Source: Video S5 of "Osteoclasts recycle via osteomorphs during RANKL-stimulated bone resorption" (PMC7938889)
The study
The authors film osteoclasts, the large multinucleated cells that resorb bone, through the tibia of anaesthetised mice by two-photon microscopy, and test how RANKL signalling affects their behaviour and fate. Lethally irradiated mice received mixed marrow from a red and a green reporter donor, so cells formed by fusion of both lineages carry both colours.

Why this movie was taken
It follows osteoclasts stimulated with soluble RANKL (sRANKL). Segments play one after another. First, intravital imaging: red is tdTomato in LYSM+ myeloid cells; green is GFP, labelled CSF1R in the frames (the video legend says BLIMP1); overlap looks yellow. Scale bar 25 µm; clock hh:mm:ss. A sequence with cell tracking follows. Last, a separate culture of osteoclasts grown from mouse marrow macrophages with RANKL and M-CSF, shown in greyscale; scale bar 50 µm, with its own clock. Coloured fills are author-added cell tracking; the thin red outline is not explained.

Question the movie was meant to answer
What do large sRANKL-stimulated osteoclasts do over time, in bone and in culture?

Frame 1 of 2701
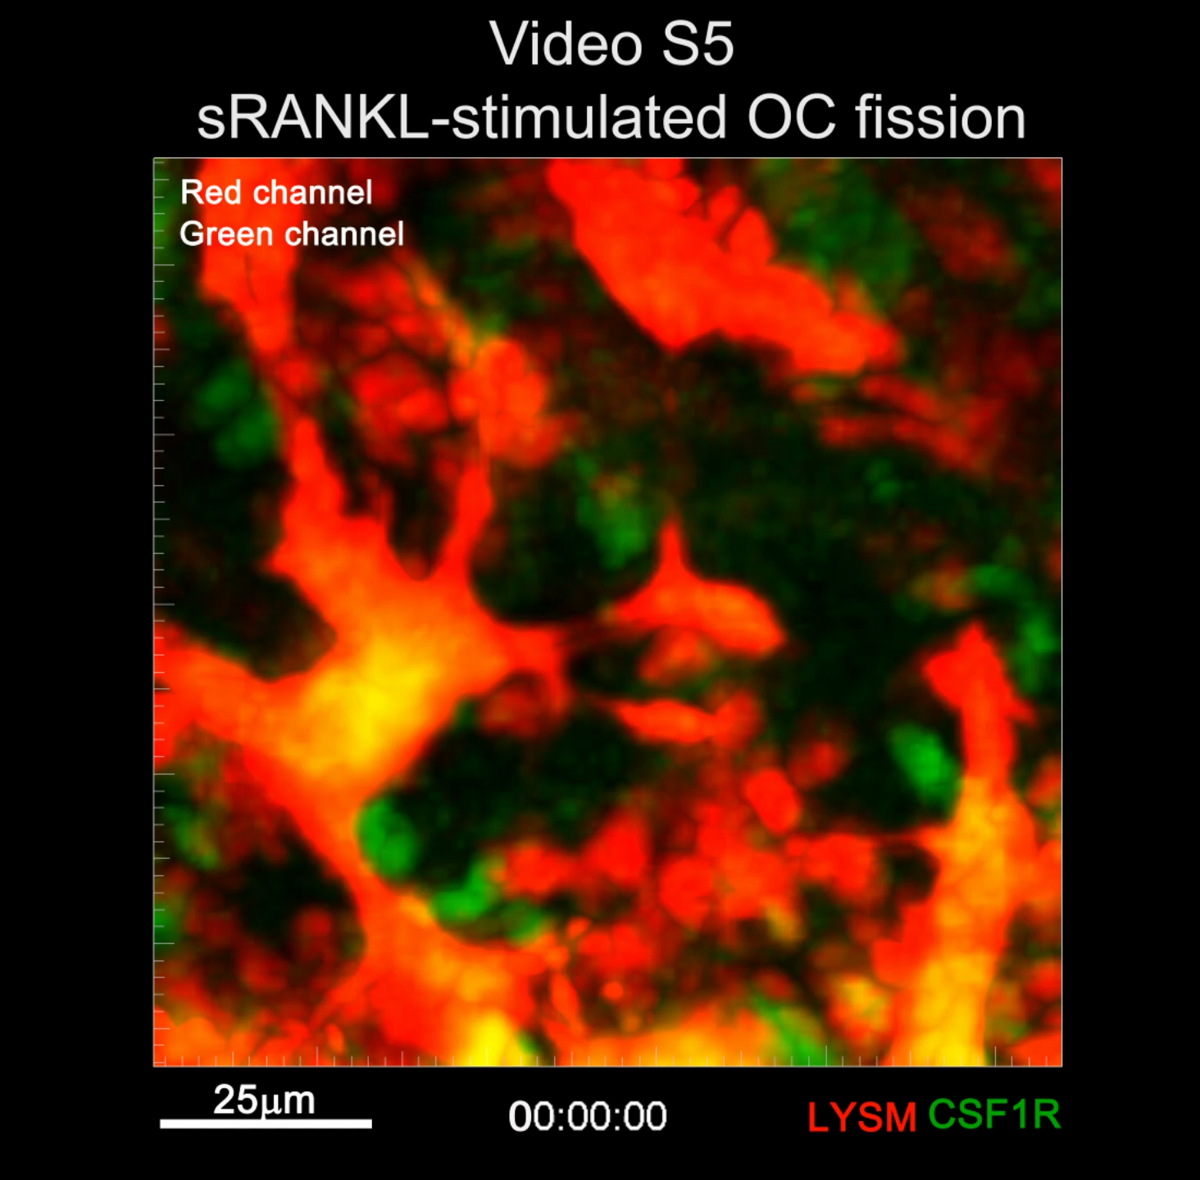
Osteoclasts are multinucleated cells that form when myeloid precursors of the monocyte–macrophage lineage fuse, driven by M-CSF and RANKL. On bone, they classically seal off a patch of surface and dissolve it with acid and proteases such as cathepsin K. Here they lie inside the tibia of a living mouse given soluble RANKL. Because the marrow came from two reporter donors, a cell carrying both LYSM-driven tdTomato and GFP probably arose by fusion and pooled its cytoplasm.

At time zero, one very large osteoclast spreads broad arms from a central body, spanning over 50 µm. Both reporters are strongest together in that body, while its thinner arms carry mostly tdTomato, perhaps because little cytoplasm lies there. Fine strands run from one arm toward smaller tdTomato-positive bodies, so the cells may form a connected network. A second elongated, dual-labelled osteoclast lies across the marrow space. Small rounded cells with one reporter, probably mononuclear myeloid cells, crowd between them, and some GFP-positive ones press against the large cell.

The movie tests whether such giants persist, keep fusing, die, or divide into smaller living cells, the fission its title proposes. A still cannot tell whether a narrow bridge is forming or parting, and overlap in depth can mimic contact.

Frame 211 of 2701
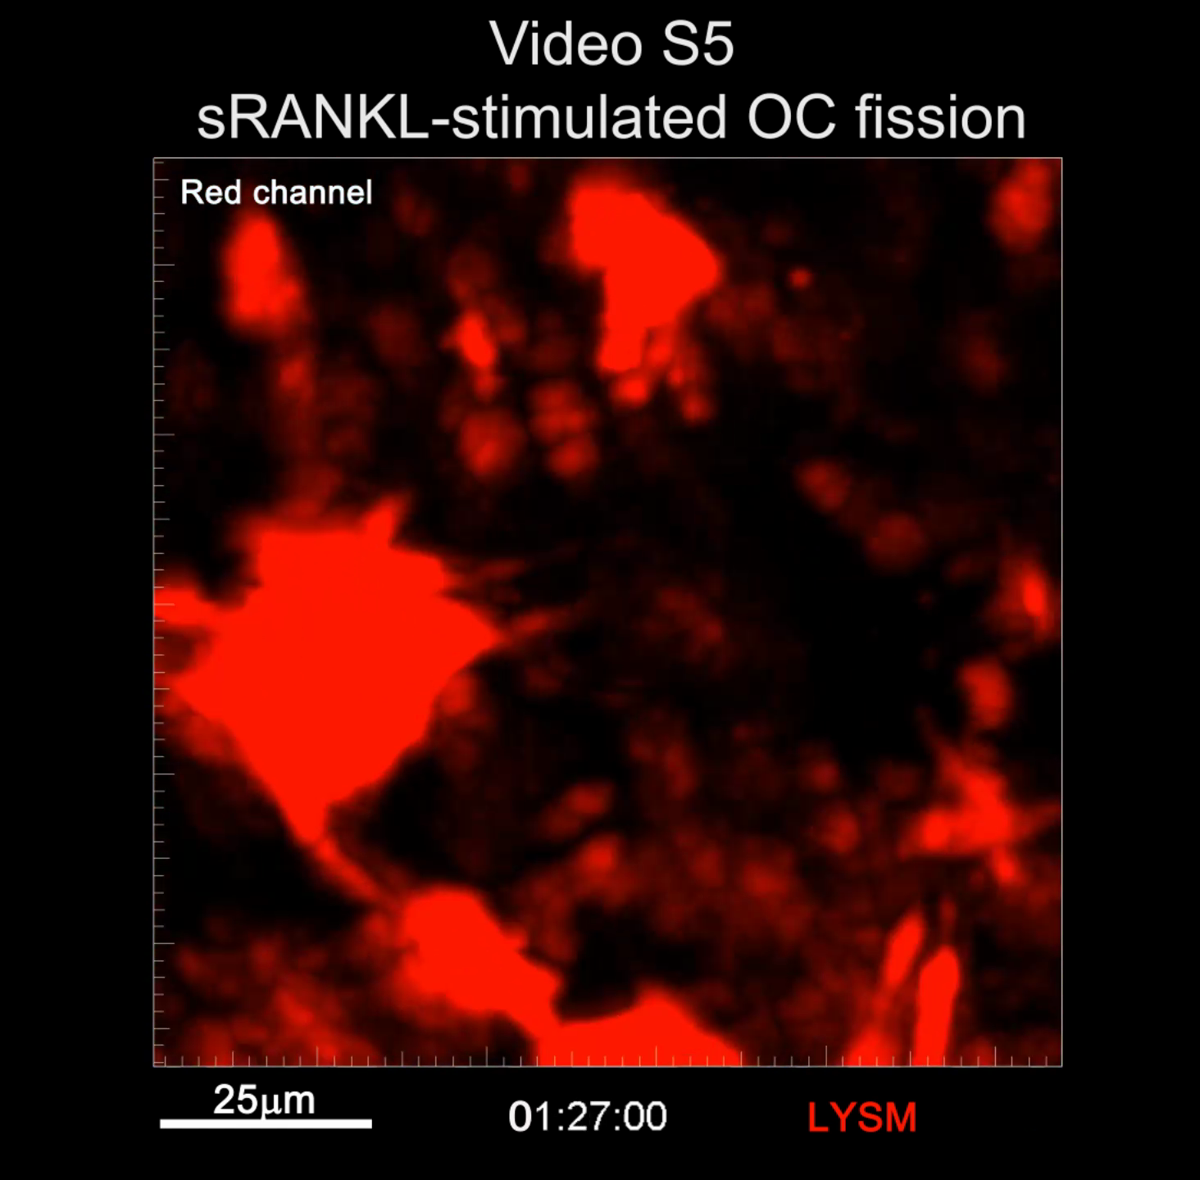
The giant osteoclast is pulling in its long arms and gathering cytoplasm into a compact body, while the link to its lower lobe is drawn out into a narrow bridge. That link stays broad for the first 21 minutes, is thin by 37 minutes, and remains a fine strand at 87 minutes, with the lower lobe now a distinct mass. This suits early fission, but the connection has not clearly broken.

Toward the upper osteoclast, fine strands join a small intermediate body at 21 minutes; that body then dwindles to wisps and is gone from view. The giant's spiky margin may be retraction fibres, left where actomyosin contraction outpaces release of adhesions. It shows no obvious blebbing or shrinkage into fragments, which argues against apoptosis.

The elongated osteoclast across the marrow splits into strands, then separate pieces. Many neighbours dim together after 21 minutes, so a focal shift could exaggerate these losses. Only LYSM-tdTomato is displayed now, so GFP sharing cannot be followed.

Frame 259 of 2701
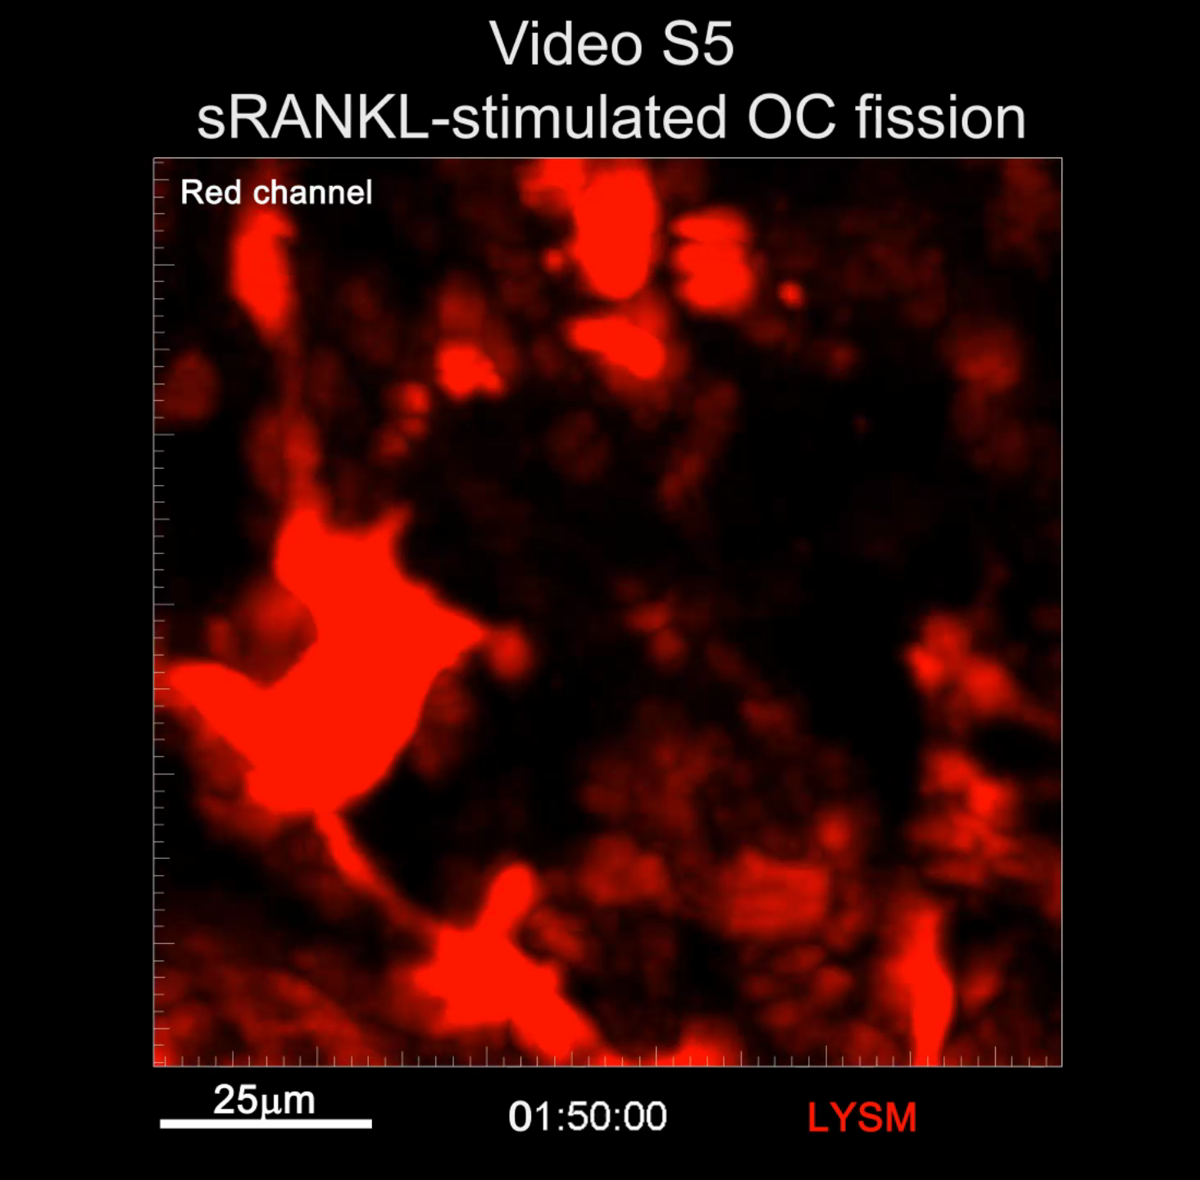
The bridge between giant and lower lobe still holds, while the upper tdTomato-bright mass comes apart into separate bodies, in a stop-start way. That mass pinches into three lobes by 92 minutes and the side lobe is almost free at 98. The lower piece nearly parts at 101 minutes, touches the piece above again at 103, and is cut off at 105 with a small fragment briefly in the gap. Three main bodies then stay bright and compact, which fits fission into living daughters better than apoptotic break-up, although touching neighbours moving apart would look alike without GFP or membrane detail.

The giant loses its fine side fibres and hollows along one flank, leaving a narrower, C-shaped body with pointed arms. It is probably redistributing cytoplasm as adhesions shift. Its bridge thickens around 98 minutes, then thins again, so cytoplasm may still pass and narrowing is not one-way. A small body that lies free beside the lower lobe at 105–108 minutes joins its outline at 110, so the lobe's apparent projection is probably a neighbour making contact, while the mass beside it at the field edge withdraws from view. Breathing motion may add the banded edges in the last frames.

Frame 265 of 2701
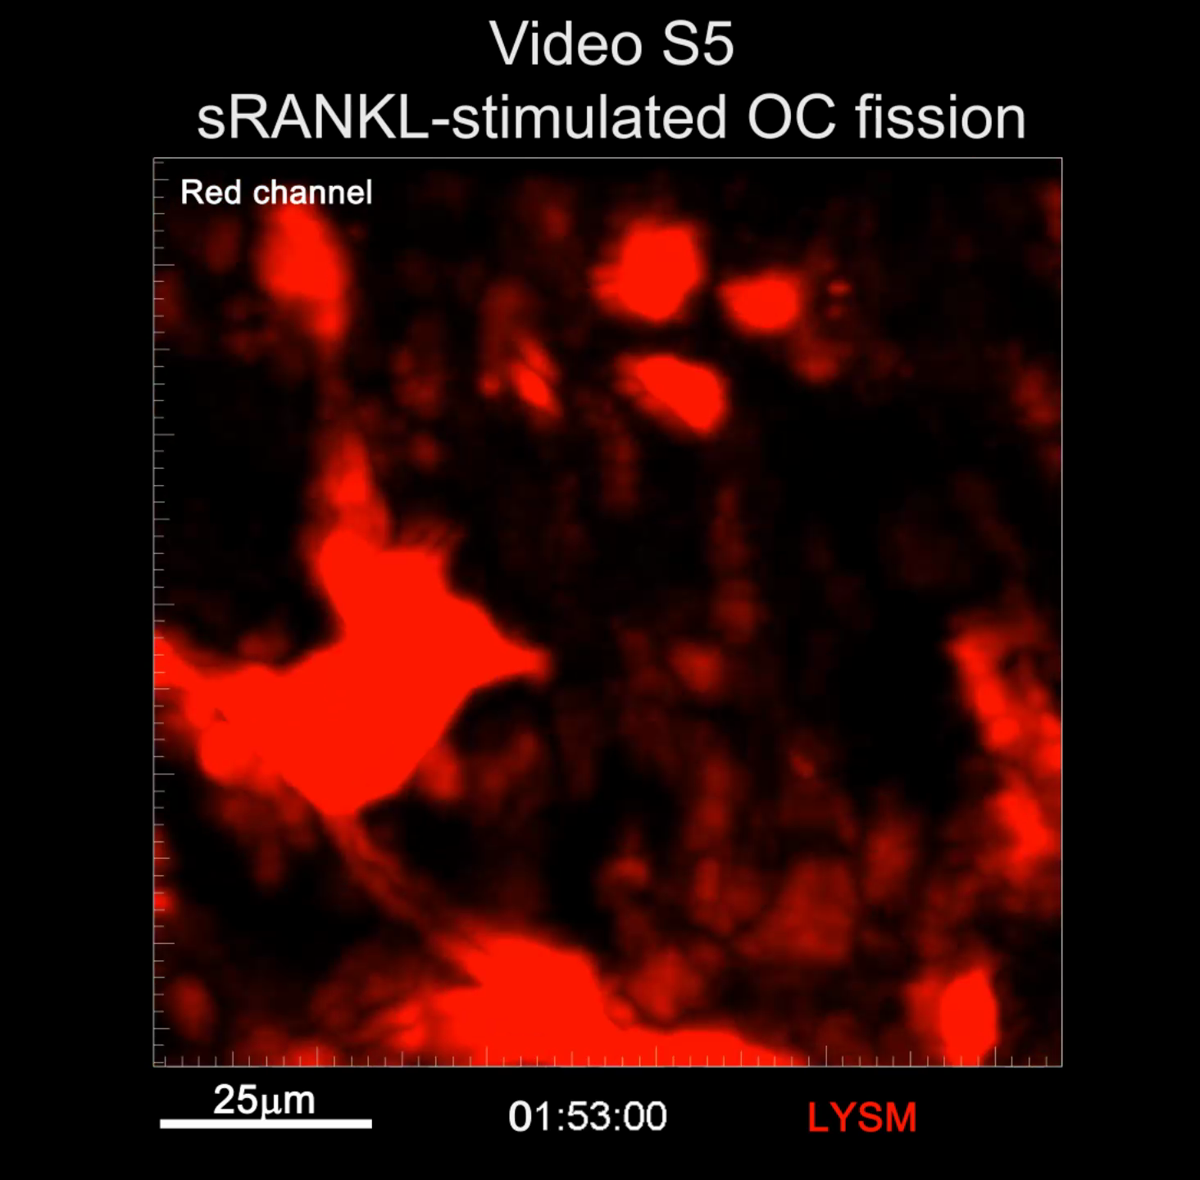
The giant osteoclast and its lower lobe remain joined, but their bridge is now paler and frayed into fine parallel strands. A tether being stretched thin would look like this. However, nearly all the cells shift together by about 5 µm in these three minutes, so the tissue probably moved and a slightly different depth may be in view. The thinning is therefore weak evidence for separation.

The same caution applies to the giant's hollow flank, which has filled in to leave a broad arm, and to the lower lobe, which now looks larger and runs along the field edge. Cytoplasm could have flowed back into both, but a deeper or shallower slice through the same cells would explain such a fast change more simply. The strand from the giant to the cell above it also fades midway.

The three upper bodies keep their separation through the shift and stay bright and compact, which supports intact, separate cells but does not prove a common parent.

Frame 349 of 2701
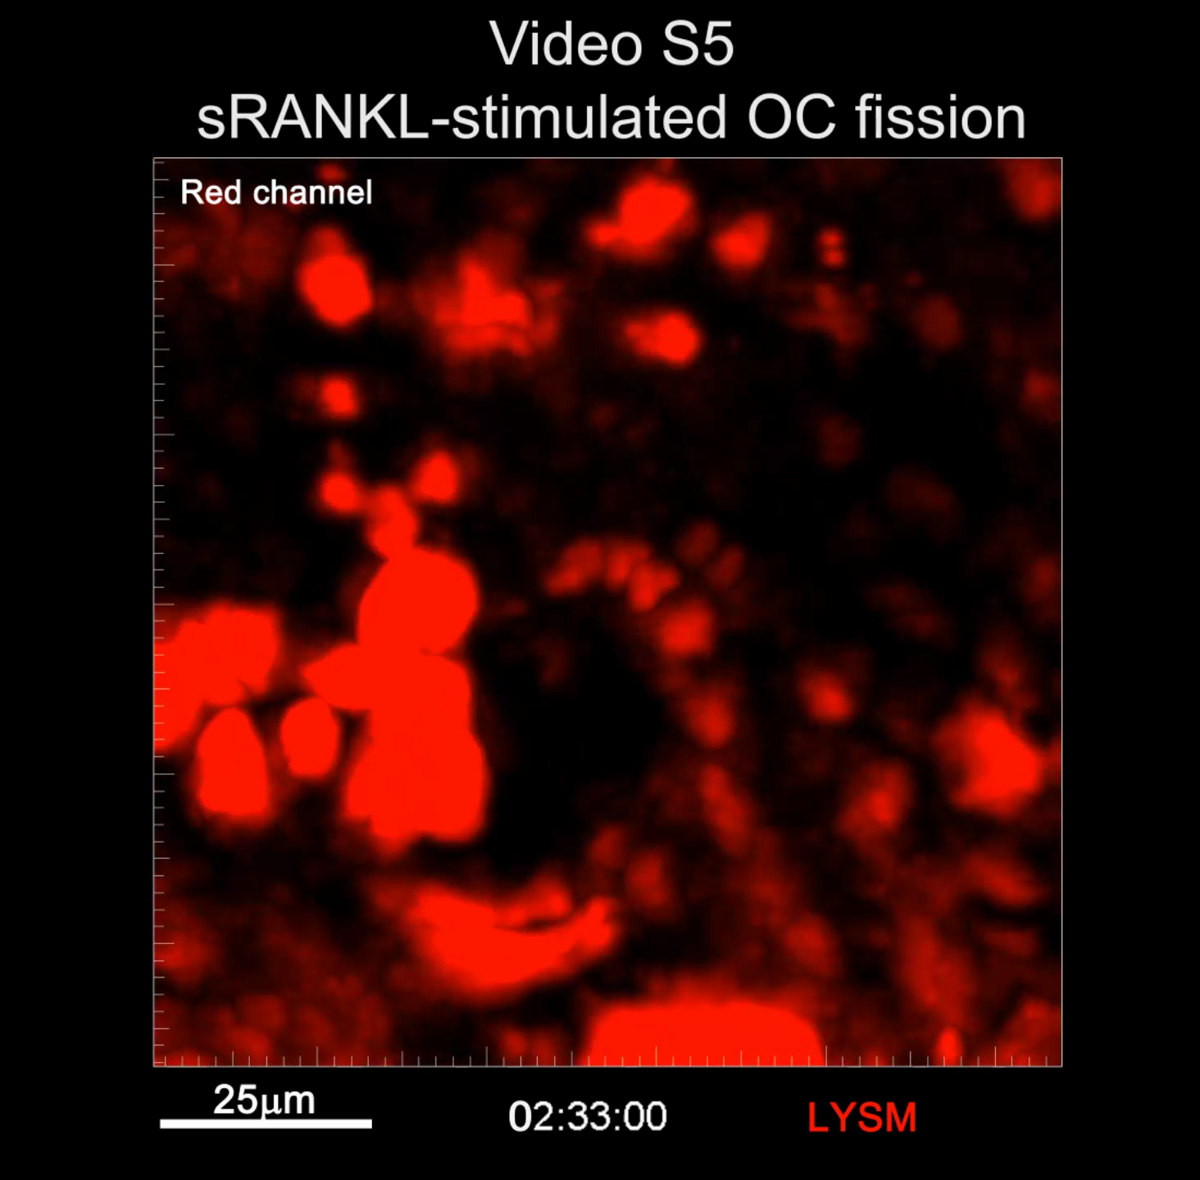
The giant osteoclast now breaks up, first losing its long links and then dividing its body into lobes. Its bridge to the lower lobe is a faint strand at 1:55, is gone by 1:57 while the tissue holds still, and stays gone for over half an hour with both cells bright, so real separation is now much likelier than a depth effect. The broad arm that ran to the field edge from the start is cut next: a seam crosses it by about 2:06, and by 2:14 a gap separates a bright edge mass from the giant, which rounds up as the strand to the upper cell also fades. Probably adhesions release while cortical actomyosin contracts. The parting is not clean, because the edge mass and giant touch again from 2:16 to 2:21.

From 2:16 furrows cut into the body. By 2:33 it is a column of rounded lobes with smaller beads at its upper end; a body about 7 µm wide lies on its flank, and the edge mass has given off one about 13 µm long. The lower lobe also parts from the mass beyond it.

Multiple fission fits. The earlier argument against apoptosis is weaker now, since small beads could be blebs or apoptotic bodies, and a laser-damaged osteoclast in another movie of this study also turned lobed before crumbling. The bright, smooth larger pieces favour intact cells, and their later persistence would be a better test.

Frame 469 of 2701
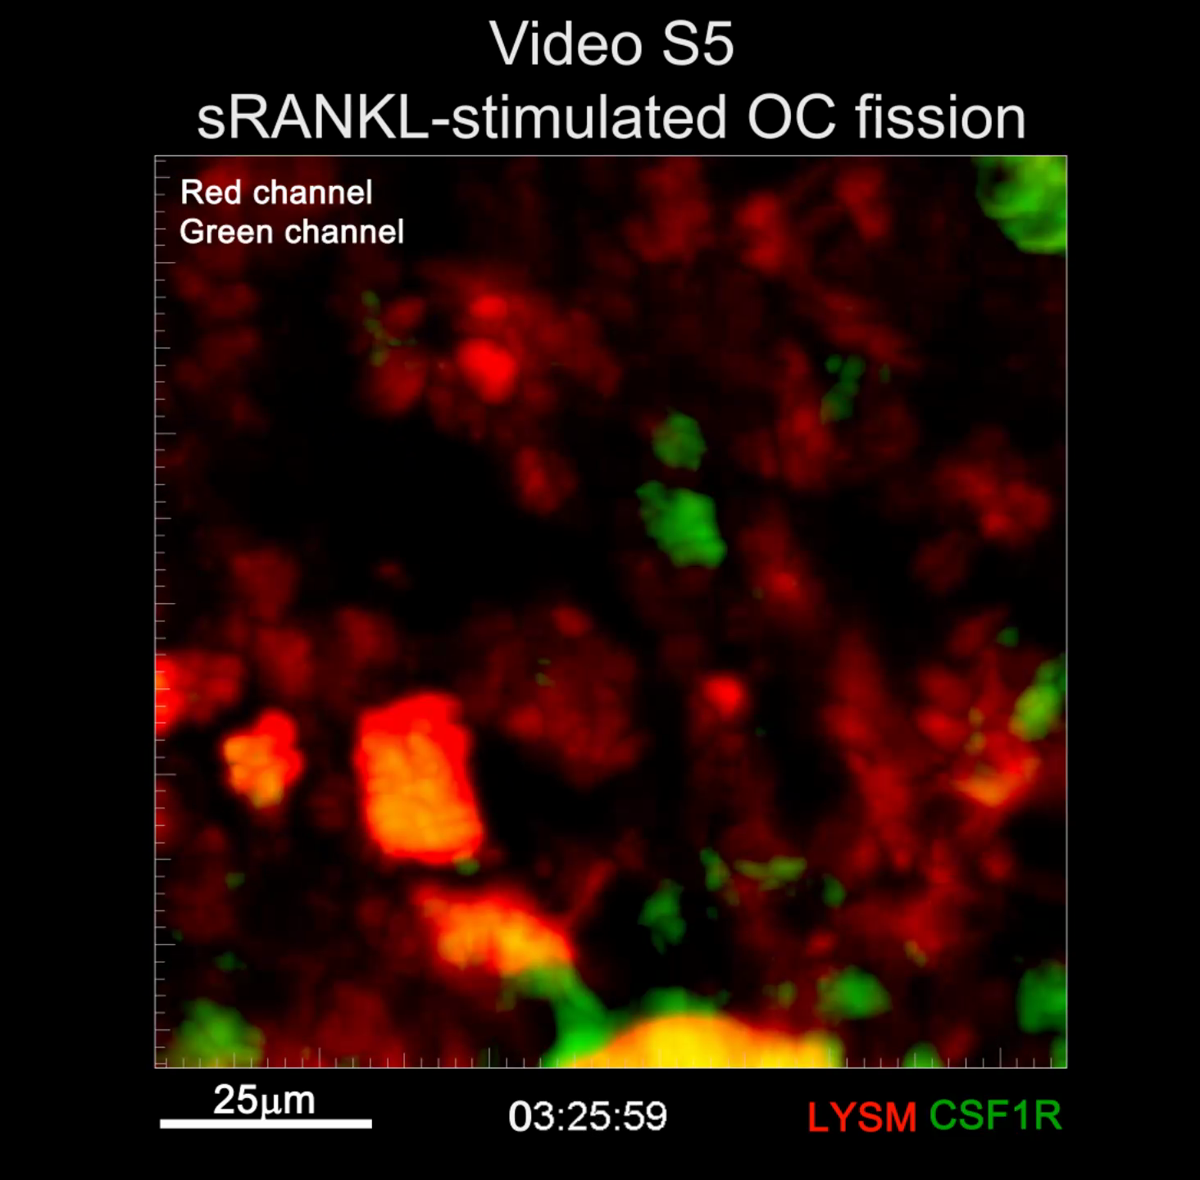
The giant osteoclast has finished dividing its column, and its pieces now both part and rejoin. By 2:39 a side lobe has left the column and joined the edge mass, and the small flank body has met the larger one and can no longer be told apart. That larger flank body and the edge mass then share one outline from about 2:42 to 3:00, before a gap opens at 3:03. Re-fusion followed by fission is possible, but the group's projected area does not grow as pieces arrive, so overlap in depth would look the same.

By 2:38 the column's top is a separate body about 9 µm long, with tiny beads later in the gap below. It drifts some 14 µm sideways between 2:42 and 3:20 while the main body holds its place, so tissue motion alone cannot explain it; it may be crawling. The main body stays compact, about 15–18 by 20 µm, and keeps changing outline without fragmenting for over 40 minutes. In another movie of this study a laser-damaged osteoclast crumbled into dim fragments within a comparable time, so this cell is probably alive.

With GFP displayed again at 3:26, the main body, larger flank body and lower lobe all carry both reporters, as pieces of one fused cytoplasm should. The GFP-positive link from the lower lobe to the mass beyond lacks obvious tdTomato, so it is probably a neighbouring cell rather than a shared bridge.

